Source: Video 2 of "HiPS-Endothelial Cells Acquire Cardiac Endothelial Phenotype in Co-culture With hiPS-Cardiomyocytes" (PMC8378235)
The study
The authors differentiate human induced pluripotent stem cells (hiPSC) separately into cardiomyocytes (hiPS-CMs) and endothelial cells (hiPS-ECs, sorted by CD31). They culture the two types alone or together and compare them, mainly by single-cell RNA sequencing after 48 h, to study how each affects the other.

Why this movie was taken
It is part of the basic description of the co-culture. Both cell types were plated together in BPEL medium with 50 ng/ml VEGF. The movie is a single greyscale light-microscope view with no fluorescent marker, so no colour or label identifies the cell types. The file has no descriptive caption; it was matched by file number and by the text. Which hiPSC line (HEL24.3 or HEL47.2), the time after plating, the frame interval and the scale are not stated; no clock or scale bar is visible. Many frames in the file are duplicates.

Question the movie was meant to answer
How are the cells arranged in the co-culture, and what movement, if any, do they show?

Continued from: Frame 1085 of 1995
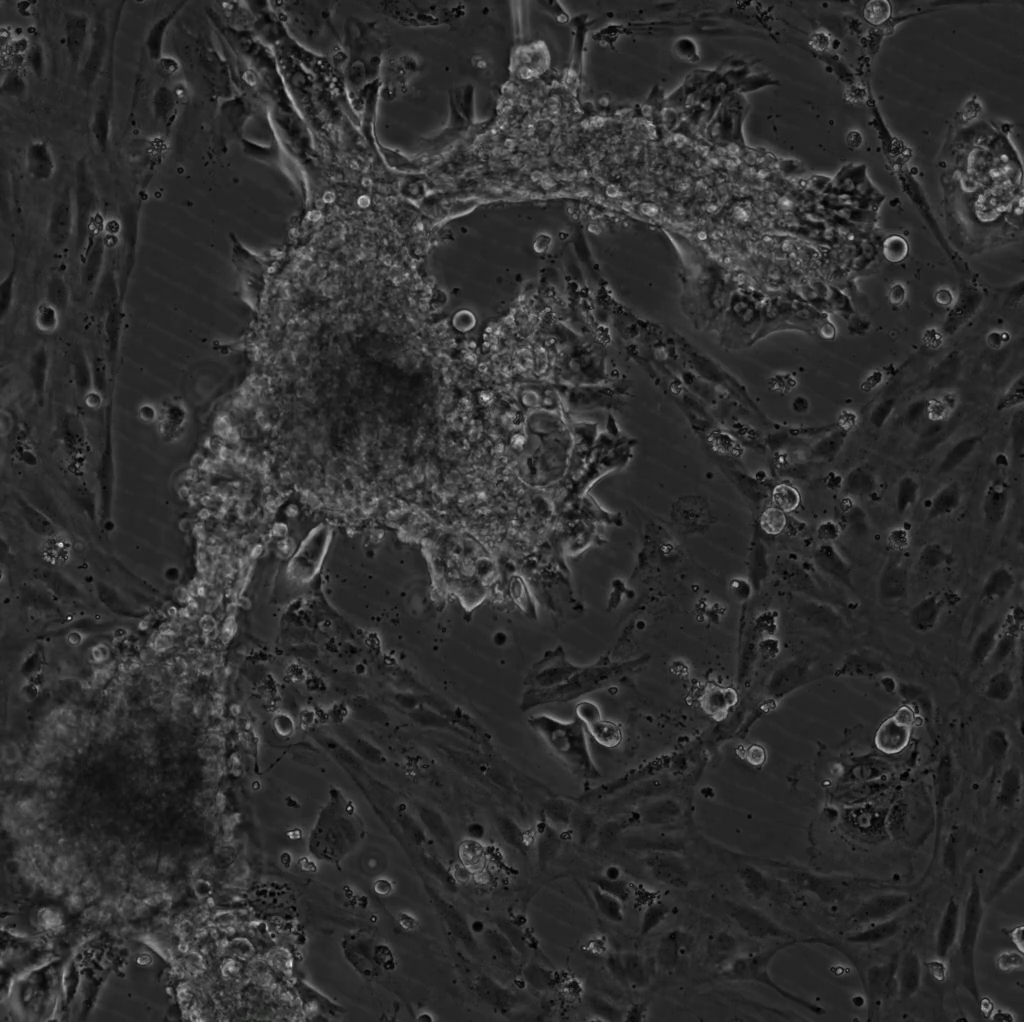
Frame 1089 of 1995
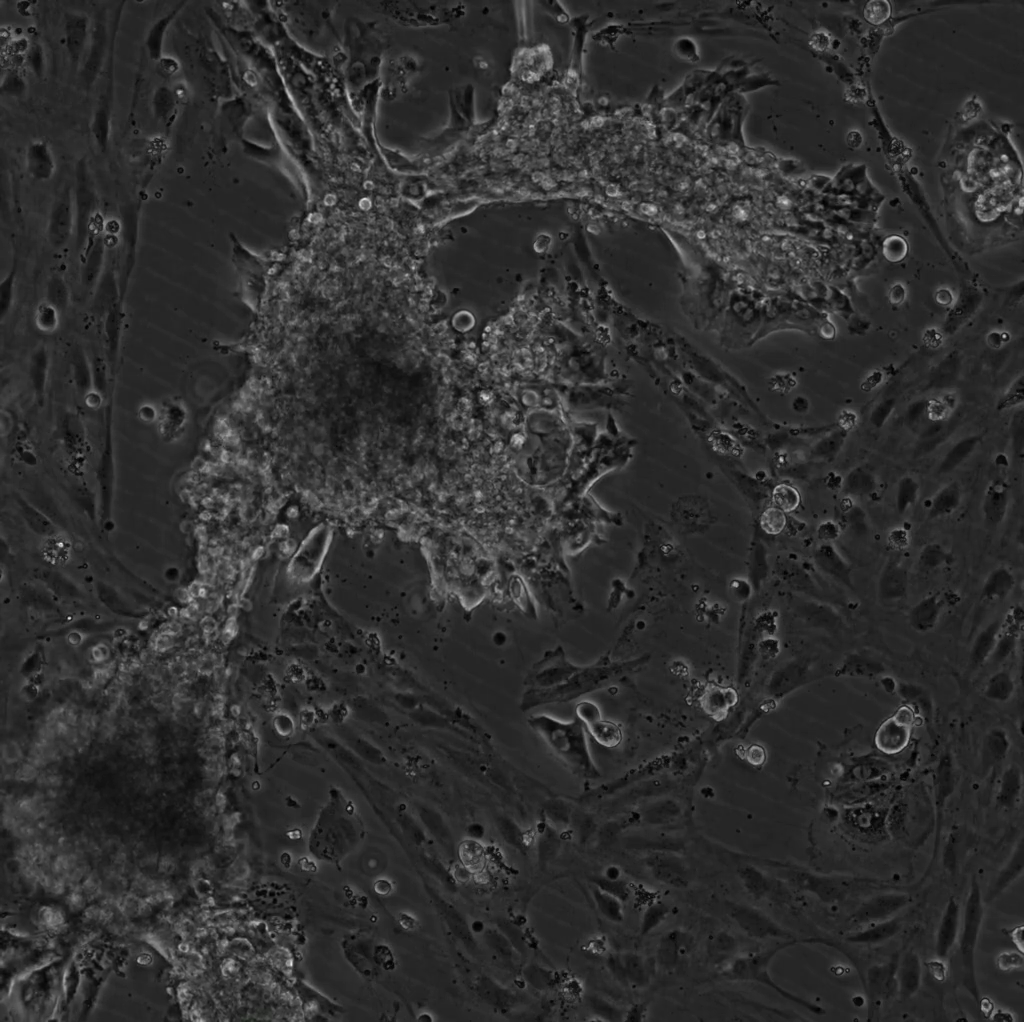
The tissue is in the rising phase of a contraction, which confirms the onset suggested in the last note. Within these four frames the rounded cells on the upper neck move toward the thick core by about a fifth of a cell width, reaching a little over half the travel usual for a beat. This is probably the force-generating upstroke, when calcium released through ryanodine receptors frees actin for myosin and coupled hiPS-CMs shorten almost together.

The knob on the arched arm is ahead of the neck and is drawn farther into the arm, while the arm's free end moves the opposite way, toward the base. This convergence within the arm supports contracting cells there and is not a passive pull from the core.

The lower margin of the broad lobe begins to move toward the core, more slowly than the neck. The bridge end shifts strongly toward the second cluster, and that cluster's far margin has already covered about half its usual inward travel. Contraction therefore appears in both clusters, the arm and the bridge within a few frames, as expected if excitation spreads quickly through connected cells. The flat cells stay still, so neither stage nor fluid movement explains it.

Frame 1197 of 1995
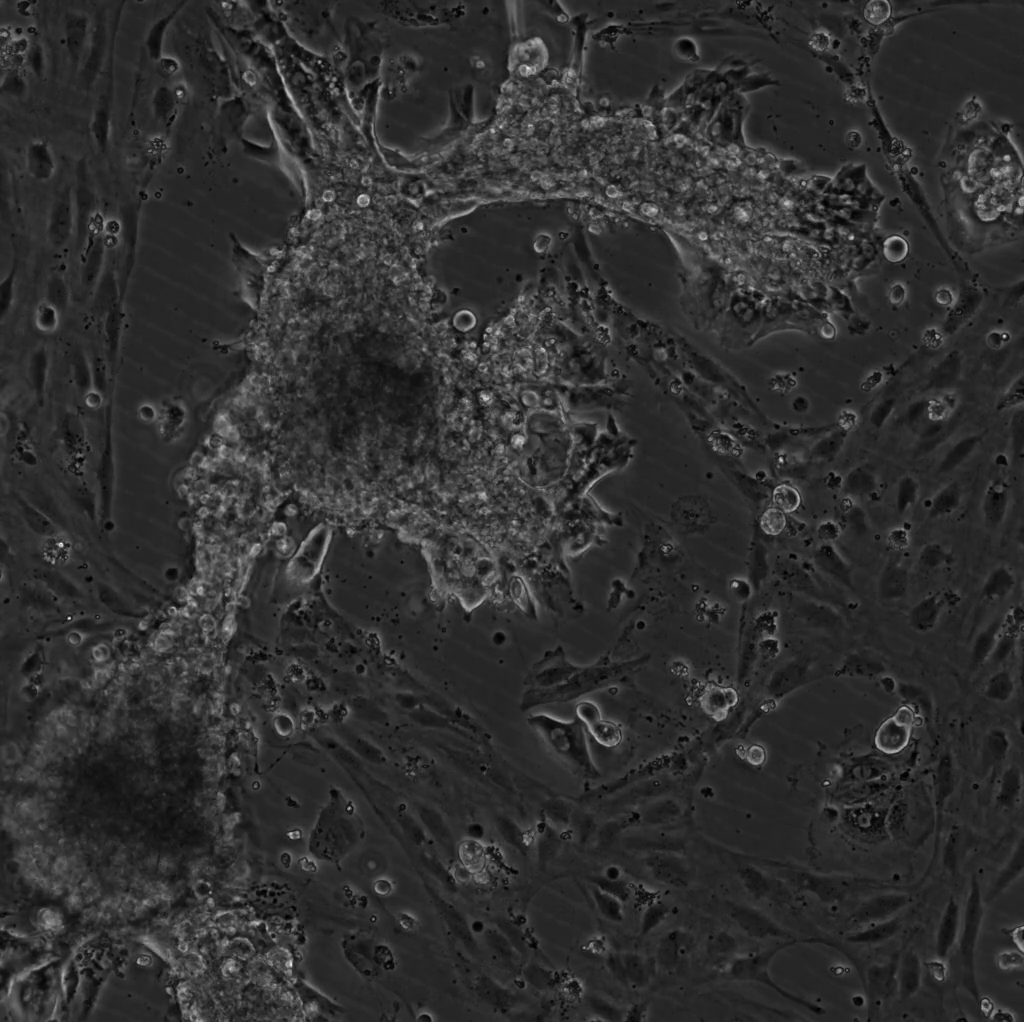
The contraction caught in the last note runs to its peak and then relaxes, completing another beat. The rounded cells on the neck reach their greatest shift within about the first tenth of the interval, remain more than halfway to one side of their resting place until a little past its middle, then slip back and are at rest for the last third. Calcium is probably being pumped back into the sarcoplasmic reticulum, so cross-bridges detach and stretched attachments pull the tissue outward.

The knob on the arched arm travels farther than the neck but returns earlier, about 28 frames ahead at half-release. The arm's free end returns as late as the neck, so the early release belongs to the knob and not to the whole arm. Its tether may pull it back while force in the arm is still only partly gone.

The lower margin again shows round and oval cell outlines clearly once it is relaxed, and they are less distinct at the contraction's height, so their appearance follows the phase of the beat.

The second cluster contracts and relaxes in the same interval, with its far margin drawn toward its own body and then released, so the beat is shared across the bridge. The flat cells stay put.

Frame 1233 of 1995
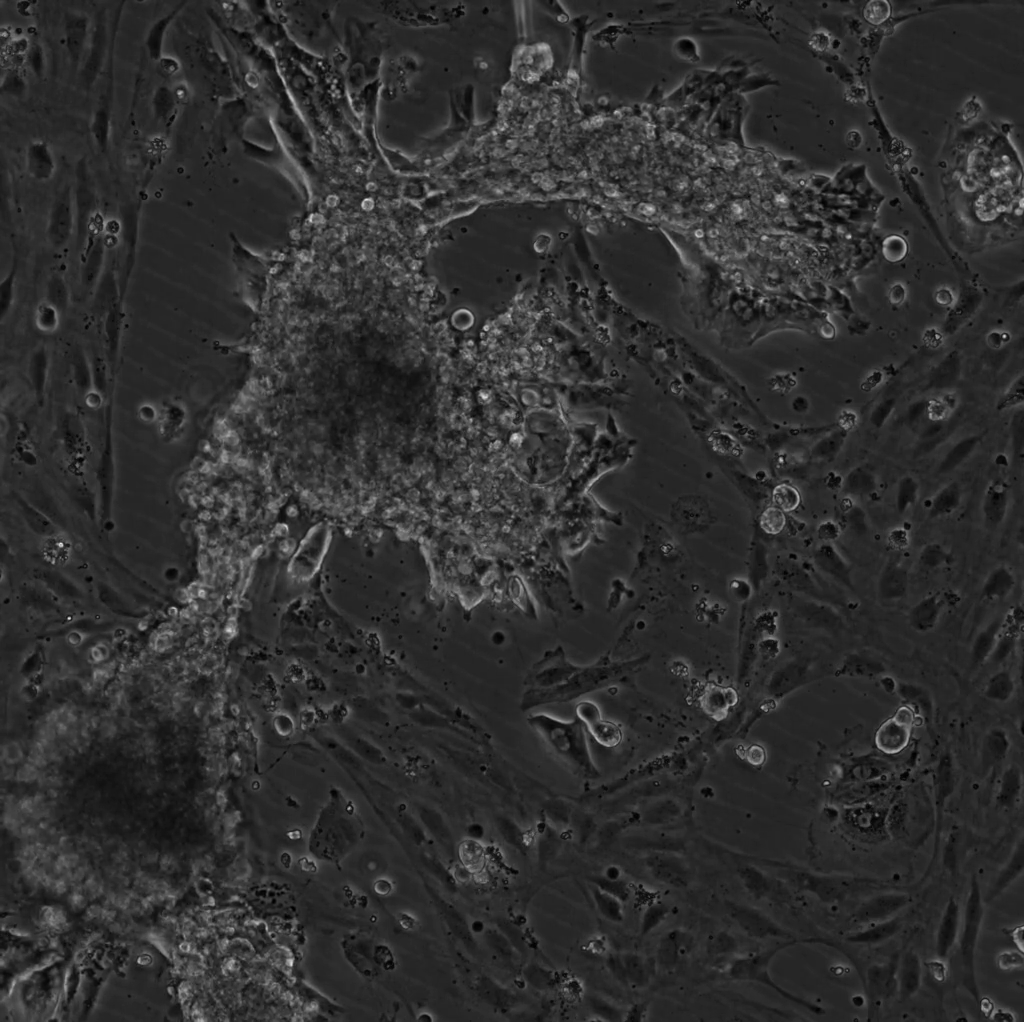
Both clusters contract again after a rest, and this beat shows tissue converging on the central core from more than one side. Neck cells stay still for a little over the first quarter of the interval, shift quickly toward the core, then hold. Cells around the oval structure in the broad lobe move slightly the opposite way, also toward the core; the interior of the lower lobe moves much farther, and the outlines along the lower margin become less distinct. This opposed motion fits coupled hiPS-CMs shortening throughout the mass and cannot be drift. The lobe's outer edge moves least, probably because adhesions restrain it.

The arm's knob again travels farther than the neck, and it has already given back about a third of its movement by the end, while the neck still holds.

The second cluster is drawn inward a few frames after the neck, with the bridge end moving toward it. The same order in each beat fits excitation spreading through both clusters.

This onset follows the one near frame 1085 by about 122 frames, consistent with spontaneous pacing but not convertible to real time. The rounded pair among the flat cells also starts one of its small shifts late in the interval, about 18 frames after the clusters, a lag that differs from earlier ones. The flat cells remain still.

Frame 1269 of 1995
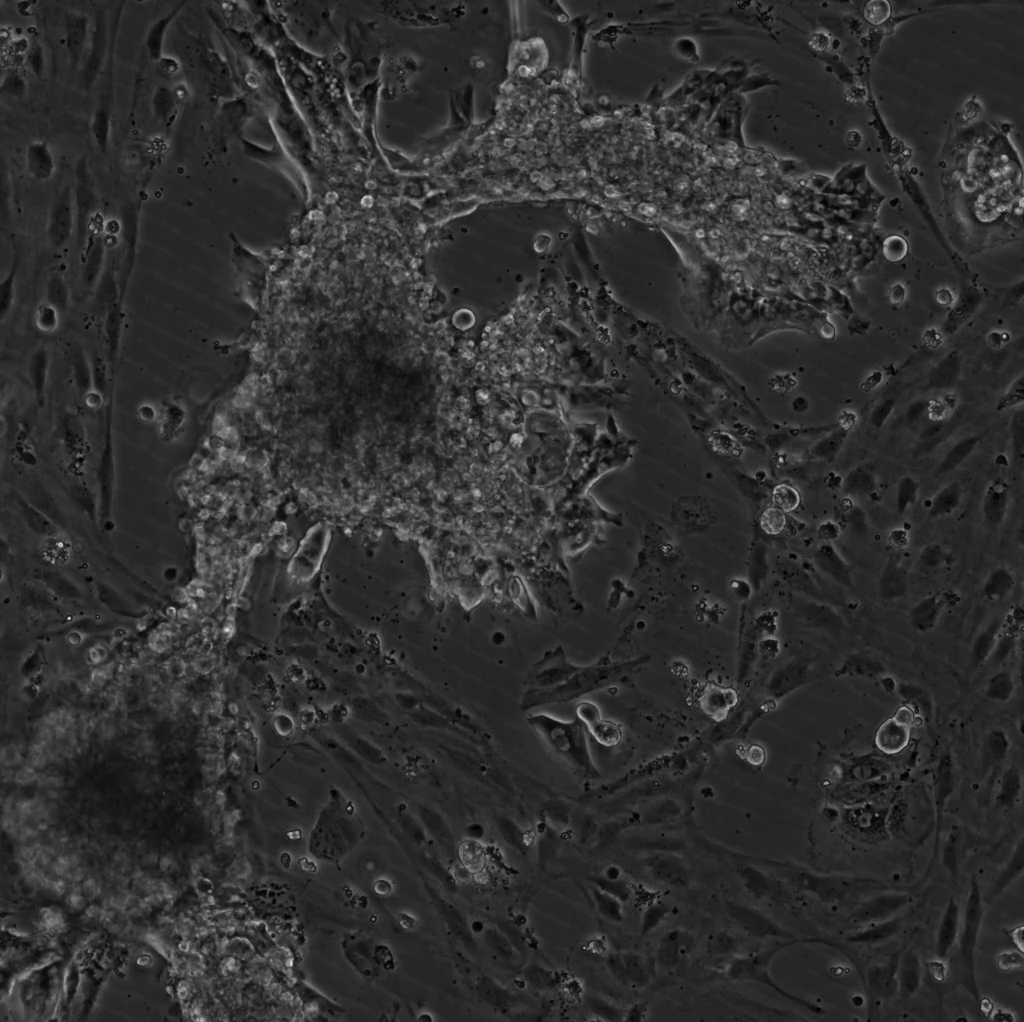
The tissue is relaxing, but the beat that began in the last note is not over. The knob on the arm recoils by about an eighth to a sixth of its own width and is fully back by the end. The neck cells slip back much less and are still about two-thirds displaced, with their return speeding up in the last frames. The lower margin and the arm's free end also remain drawn in. The knob's release comes about 120 frames after the previous one, matching the spacing between the contraction onsets, so each beat's time course is closely repeated.

The knob moves outward from the arm and slightly away from the arm's free end, not straight away from the core, so contraction draws it mainly into the arm's own body. That strengthens the case for contracting hiPS-CMs there. The thin process tethering the knob shifts with it and may explain why it recovers before the rest, by pulling it out while cross-bridges elsewhere still hold load.

The second cluster stays drawn in and only begins to let go at the end, in step with the neck. The rounded pair among the flat cells holds its own small shift meanwhile, and the flat cells stay still.

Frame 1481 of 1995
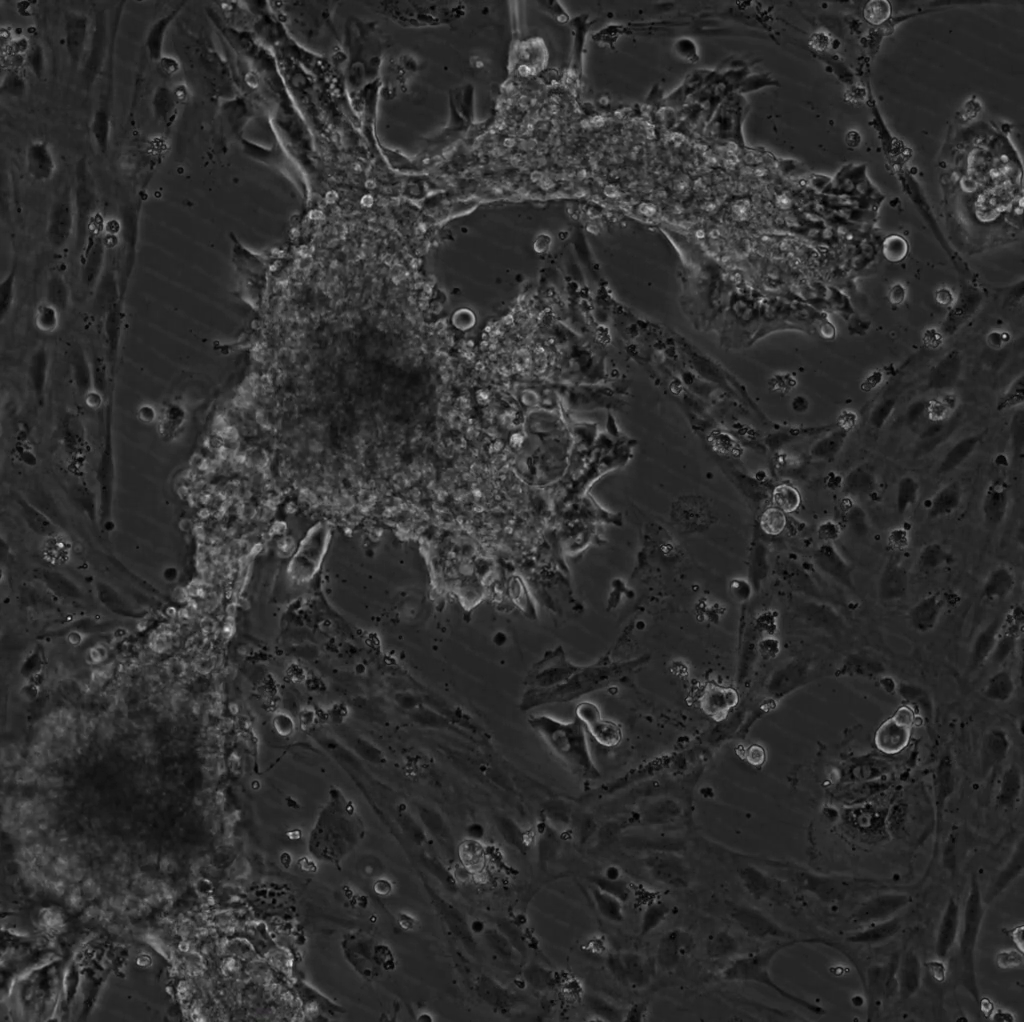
The clusters keep beating without remodelling: two more beats pass, and the resting outline, dark core, arm, bridge and anchoring processes match the earlier state. In the latest cycle the neck cells rest, move quickly toward the core by about half a cell width, then return more slowly. At this frame they are still about halfway displaced, while the arm's knob is already back. Fast shortening with slower release fits rapid calcium release followed by gradual reuptake and elastic recoil. The tissue is displaced for about 70 frames and rests for about 35, so contraction and relaxation together take up some two-thirds of the cycle.

The two onsets, near frames 1310 and 1418, come 103 and 108 frames after the ones before them. Pacing is therefore quicker than in the two preceding intervals of about 153 and 122 frames, and close to the rhythm early in the movie, though real time remains unknown.

The second cluster beats with each of these onsets, a few frames behind the neck, so its rate has recovered together with the central cluster's. The rounded pair among the flat cells shifts once in the same period, near frame 1377, between the two beats. The flat cells neither migrate nor contract visibly.

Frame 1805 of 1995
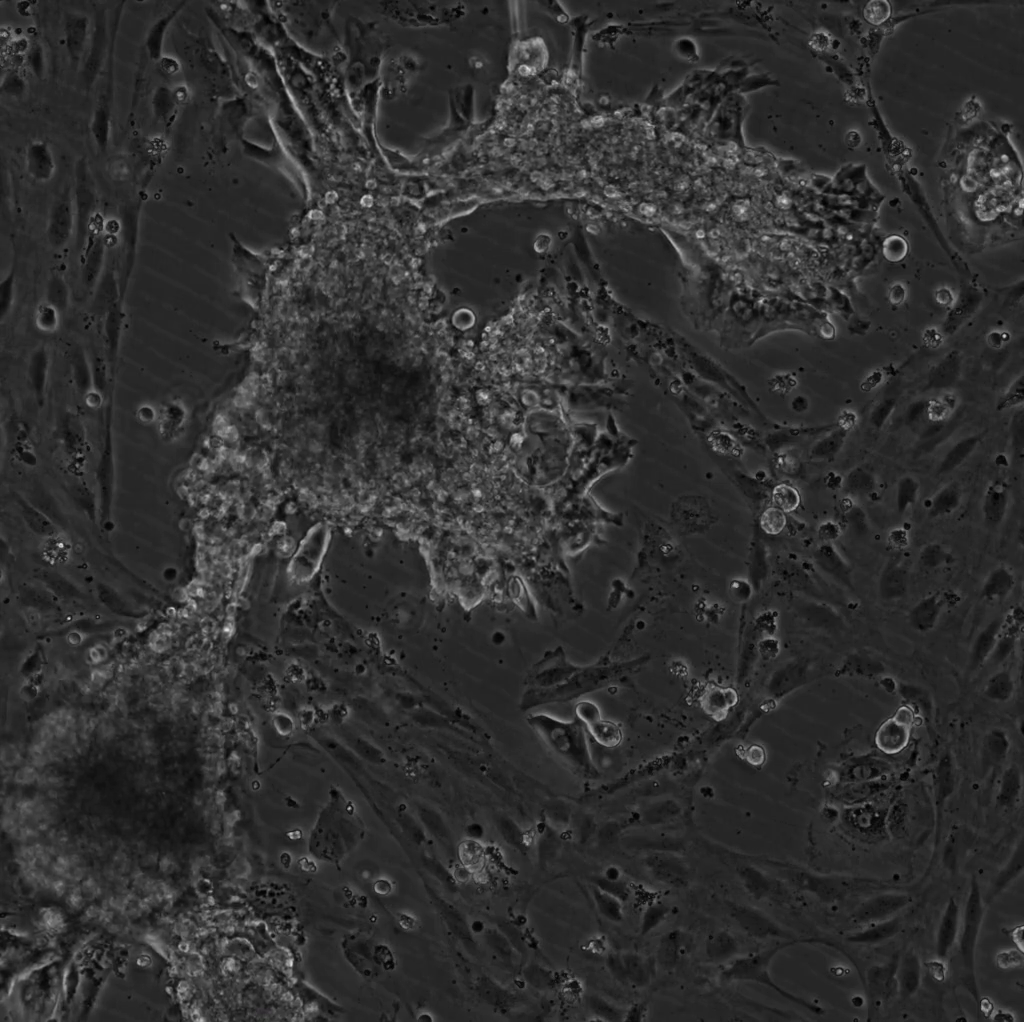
The clusters keep beating with unchanged architecture, so the hiPS-CMs probably still have steady pacing and enough energy to cycle calcium. In the latest beat the neck cells rest for a little over a third of the cycle, move quickly toward the thick core, hold briefly, then creep back. They are caught about halfway home, at the same phase as frame 1481. The matching positions of the arm's knob, lower margin, bridge and anchoring processes show that the load is borne elastically, without visible fatigue or detachment.

Three beats began in this interval, 105, 104 and 115 frames apart. The second cluster took part in each, keeping the same short delay, so the link between the clusters has not failed in any beat so far. The rounded pair among the flat cells shifted twice, near frames 1569 and 1725, about 156 frames apart. It keeps a slower rhythm than the clusters and probably marks a separate contractile cell that is not coupled to them.

The flat cells again stay put, but their stillness says little about behaviour over hours. Single hiPS-CMs elsewhere beat 12–66 times a minute (PMC3984432), so the movie probably spans no more than a minute or two, too short to see endothelial migration or compaction.

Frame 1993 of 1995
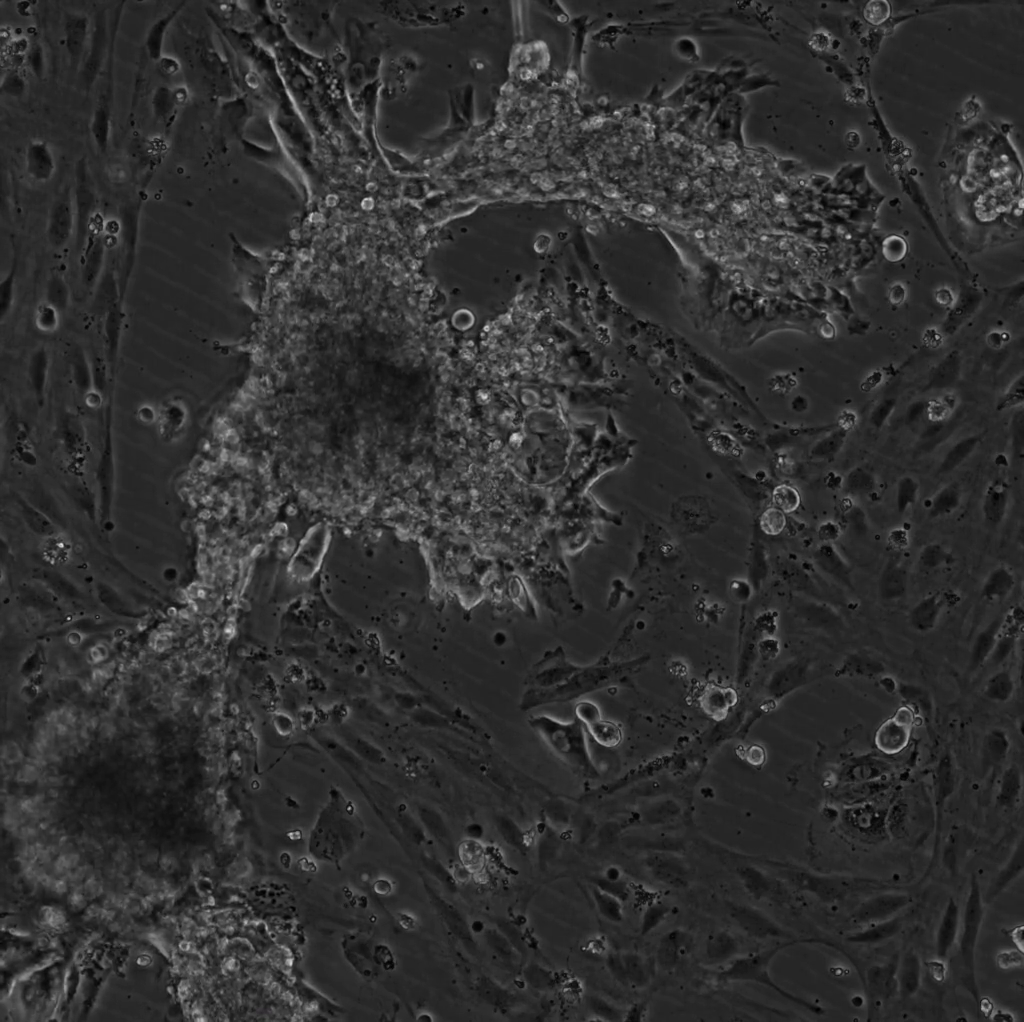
The movie ends partway through another beat, with most of the tissue still shortened. The neck cells finish the previous release, make one complete beat starting near frame 1846, rest, and are pulled again near frame 1954. By the last frame they have barely begun to return, while the arm's knob has already given back about two-thirds of its travel, the same early release as in other beats. Cells around the lobe's oval structure are still shifted slightly the opposite way from the neck, toward the core. The displaced tissue is therefore in a contraction phase, not remodelling: calcium is probably being cleared while cross-bridges still bear load.

The two onsets come 104 and 108 frames after the ones before them, so pacing is regular at the end.

The second cluster contracts in both beats and is still drawn in at the last frame. It has now followed the central cluster in every beat of the movie, long pauses included, which supports electrical coupling across the bridge; a part played by mechanical pulling cannot be excluded.

The rounded pair among the flat cells shifts once more, near frame 1889, out of step with the clusters. The flat, presumably endothelial or stromal cells show no beating of their own.

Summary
The co-culture forms multilayered clusters joined by cords and anchored to the dish, with flat cells between them. The movie opens as one beat relaxes and then shows 18 contraction onsets, from near frame 64 to near frame 1954. The central cluster, its arm, the bridge and the second cluster all take part in every one, so both clusters very probably contain hiPS-CMs. Calcium-triggered sarcomere shortening would explain the quick pull, and calcium reuptake with elastic recoil the slower release. Onsets are mostly 99–115 frames apart, with longer intervals of about 137 (frames 590–727), 153 (932–1085) and 122 (1085–1207). The neck is displaced for a nearly constant 68–73 frames, so almost all the variation lies in rest, which ranges from about 29 to 83 frames. Resting outlines do not change, but the movie is probably too short to reveal migration or compaction.

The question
The movie answers the question partly. Arrangement is clear in frame 1: dense clusters, cords, a bridge, and flat cells around them. Movement is also clear: the clusters contract and recoil together, with tissue converging from opposite sides while the spread flat cells show no beat-locked motion. The second cluster's far margin moves inward by about half a neck-cell width, as far as the neck cells, only a few frames after them, and it shares every long pause. That supports excitation passing across the bridge, although stretch-triggered beating is possible and no electrical signal was recorded. Cell identity is not answered: flat cells could be endothelial or stromal, and endothelial cells could lie inside the clusters. The movie cannot give beats per minute or reveal an endothelial effect without a matched cardiomyocyte-only control.

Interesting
First, the long pauses are real in the movie and not a frozen stretch, because a pair of rounded cells moved on its own during both of the longest. They extend the usual interval by about a third to a half, whereas one dropped beat should double it, so a briefly slowed pacemaker is more likely than failed conduction. Timestamped calcium or voltage imaging would test this.

Second, that rounded pair, lying among the flat cells, shifts and recovers 11 times, at intervals of about 152–252 frames, by only a few hundredths of a cell width and with no fixed phase to the clusters. A separate, uncoupled hiPS-CM beneath or beside it is my best guess, with moderate confidence. Troponin and CD31 staining with calcium imaging would test it.

Third, the arm shortens on itself: its knob and free end move toward each other. The knob travels farthest, about a quarter of its own width, and releases roughly 30 frames before the neck. Its tether may pull it back, or the cells beneath it may relax earlier; cutting the tether would separate these.

Fourth, the bridge is compressed in each beat, so it probably contains contracting cells. Non-muscle cells could still carry current, since fibroblasts elsewhere link cardiomyocyte networks electrically, though more slowly (PMC3123623). Blocking gap junctions or cutting the bridge would show whether the clusters then part company.

